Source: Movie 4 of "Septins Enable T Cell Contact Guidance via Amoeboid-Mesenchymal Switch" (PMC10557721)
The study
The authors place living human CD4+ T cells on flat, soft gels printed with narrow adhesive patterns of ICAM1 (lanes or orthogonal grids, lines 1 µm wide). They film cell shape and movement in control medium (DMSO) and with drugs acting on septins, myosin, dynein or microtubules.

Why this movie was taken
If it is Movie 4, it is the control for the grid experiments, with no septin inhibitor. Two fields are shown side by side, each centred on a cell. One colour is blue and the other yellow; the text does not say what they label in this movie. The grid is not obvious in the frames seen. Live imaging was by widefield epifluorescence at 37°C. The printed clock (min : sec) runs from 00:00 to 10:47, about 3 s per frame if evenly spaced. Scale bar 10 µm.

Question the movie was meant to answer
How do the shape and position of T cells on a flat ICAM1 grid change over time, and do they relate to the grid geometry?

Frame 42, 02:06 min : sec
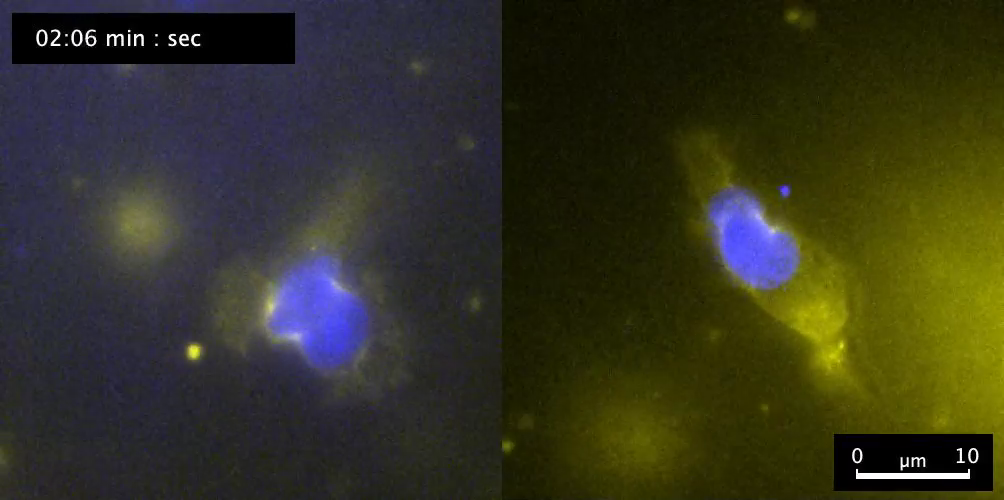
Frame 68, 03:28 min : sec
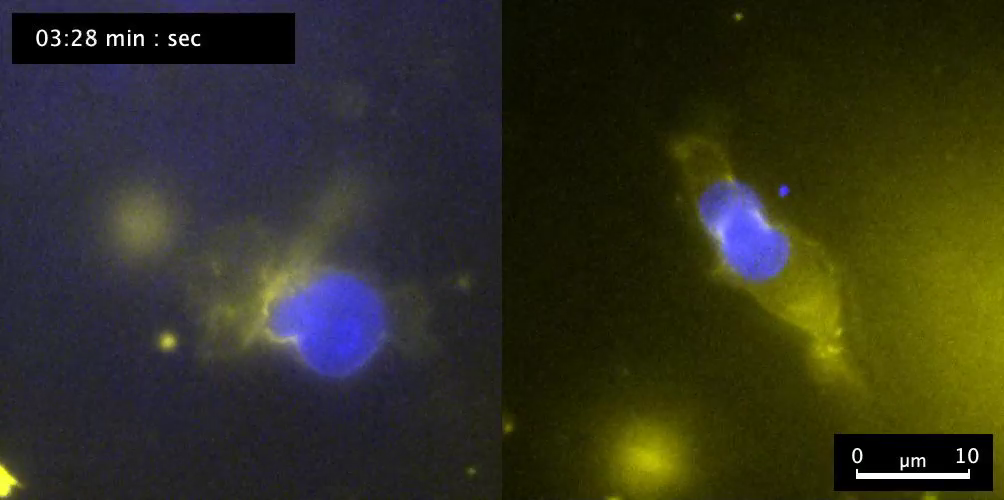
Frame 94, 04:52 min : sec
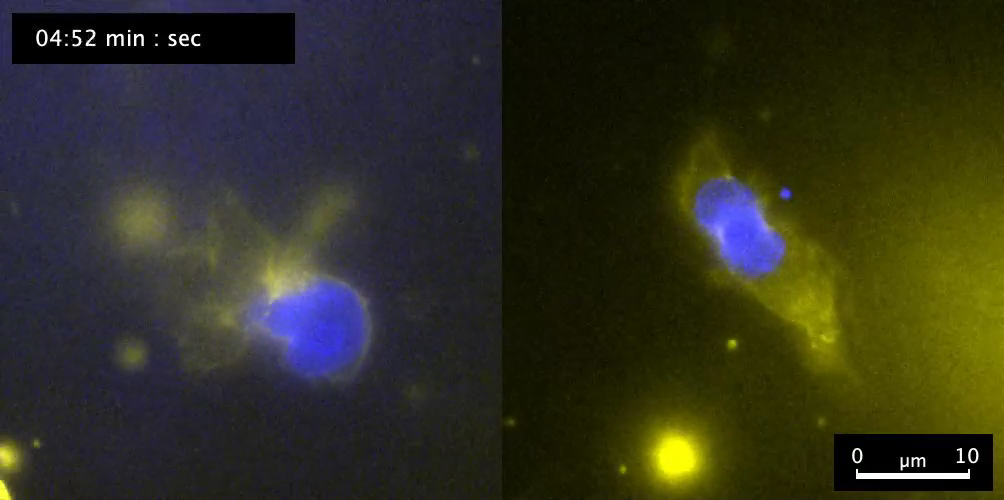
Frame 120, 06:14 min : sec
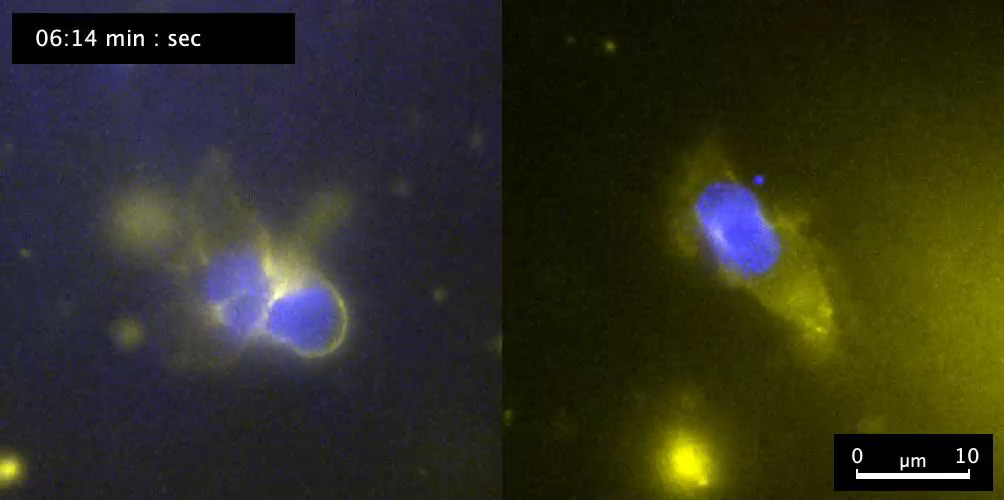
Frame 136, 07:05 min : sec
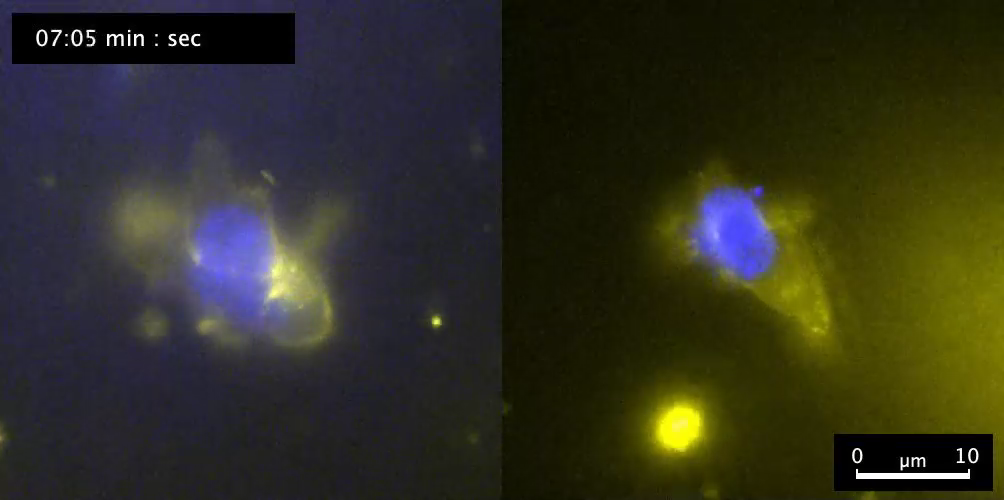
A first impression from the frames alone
A labelled focus stands in the cytoplasm before the nucleus arrives, stays put, and then becomes a notch in the nucleus. From about 03:18 the cell holds a small second-label focus clearly ahead of the nucleus, with faint fibres meeting there. By eye it stays within about 1 µm until about 06:43. The new nuclear lobe reaches it around 05:10-05:50 and then carries an indentation beside it. The notes treat the notch labels mainly as collars around the nucleus. A focus that is there before contact cannot be a product of nuclear squeezing, nor cortex merely seen through a nuclear fold. It could be a cortical actin node (perhaps with septins), an adhesion, actin lining a matrix strand, or a centrosome if the second label is not actin. The inference is that the cell or its matrix sets future constriction sites in advance, and the nucleus is shaped by meeting them.

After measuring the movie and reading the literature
Fixed spot ahead of nucleus, no clear notch
In one crawling T cell, a small bright spot (probably actin) sits almost still in the cytoplasm for over two minutes before the nucleus reaches it, but the dent the nucleus then carries beside it is shallow and no deeper than chance, and the deep nuclear waist forms at a different structure.

A T cell squeezing through tight surroundings must fold its nucleus. The first reader proposed that the fold sites are marked beforehand, by a labelled spot that waits ahead of the nucleus and then becomes a notch. The key test, whether the nucleus is notched at such spots, gave no clear support. Of 11 foci ahead of the nucleus at frame 80, four distinct ones were later met by it. None of the four sat in the most concave tenth of the nuclear front over the next 20 frames, and the main spot was near the middle of the range (percentile 0.44). All four leaned to the concave side, which is too few to build on.

The spot itself is real, in one cell. It stands out by about frame 60 and reaches contrast near 20 against a background SD of about 1. It lies about 4 µm ahead of the nuclear edge and keeps its place with an SD below 0.3 µm while the nuclear centroid moves more than 7 µm. The edge meets it at frames 105-111. Drift is at most 0.03 µm to frame 118; the same test jumps at frame 126 for an unknown reason. Random tracking seeds elsewhere are less stable and fainter. So the spot is not a product of nuclear contact.

After contact the edge stalls there for about 16 frames while the edge above advances 3.9 µm, but the edge just below retreats, so a turning nucleus would look the same. The dent is 0.2-0.44 µm deep and conspicuous only in frames 123-132. A second focus drifted before contact. The deep waist lies at another line, 3-4 µm behind, fixed to 0.1 µm but on the nuclear front from early on. Brightening of the spot is shared by neck and rear rim.

The best reading is a site-anchored cortical actin patch that the nucleus meets and passes. That it is actin is inferred from a companion movie with the same colours; matrix anchoring, height and mechanism are untested. Neither other movie can test a repeat.

The source paper's five figures, text and supplement legends do not report it, and the movie files do not match their legends. The nearest paper opened already shows actin pooled ahead of the nucleus in confined dendritic and T cells; another links local actin to local nuclear thinning. What is left is one small fixed spot in one cell.

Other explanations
1. Focus and nuclear edge at different heights, meeting only in projection, with the edge stall due to the nucleus turning (0.25). For: ordinary dent, retreat of row 325. Against: edge within about 0.5 µm of the focus for about 20 frames. Undecided without z.
2. Integrin adhesion or podosome-like spot (0.1). For: fixed in place. Against: nothing decisive; no adhesion label.
3. Centrosome with aster, if the label is tubulin (0.08). For: fibres near a compact spot. Against: label lines the cell rims and rear cortex; companion movie's yellow is F-actin.
4. Artefact: bead, drift, repeats, saturation or colour bleed (0.02). Against: drift at most 0.03 µm to frame 118, no repeated frames in this interval and no saturation of the label, beads come and go, little bleed into blue.

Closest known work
Nearest: PMC12307229 (opened in passages): dendritic cells, and activated T cells, form a central F-actin pool in front of the nucleus under compression, without needing adhesion; local actin peaks lie near collagen displacement peaks. Same: actin ahead of the nucleus, T cells included. Different, and what is left as new: a small spot fixed in the lab frame that the nucleus later meets, here 1 focus in 1 cell.
PMC4796365 (opened in passages): perinuclear actin in constrictions goes with a locally thinner nucleus in dendritic cells; actin in the constriction before nuclear entry was seen in 58% of non-passing cells that did not form the perinuclear network, and in none of 88 passing cells. Same: actin and local nuclear deformation. Different: cell type, engineered channels, actin mostly around the nucleus.
PMC8719638 (abstract only): WASP at inward membrane deformations in neutrophils.
PMC8751638 (WASp-triggered actin patches in dense tissue): not readable here, a lead only, and it may already contain the same observation. Shen et al. 2025 (Dock8 central actin pool in T cells): known only from a reference list, not found by search.

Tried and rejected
Repeated frames, saturation and colour bleed and drift to frame 118: do not explain the focus. A first drift check by centroid of the static body gave shifts up to about 26 px because other signal entered the window; registration in a tight window replaced it, though it too jumps at frame 126. Notch at foci beyond chance: not supported. Focus as origin of the deep waist: rejected, about 3-4 µm apart. Contact-specific brightening: rejected. Second focus as a repeat of standing still until contact: not clean, it drifted left before contact, although its pre-contact SD is 0.27/0.34 µm. Neck line as marking in advance: rejected, it was already on the nuclear front early on.

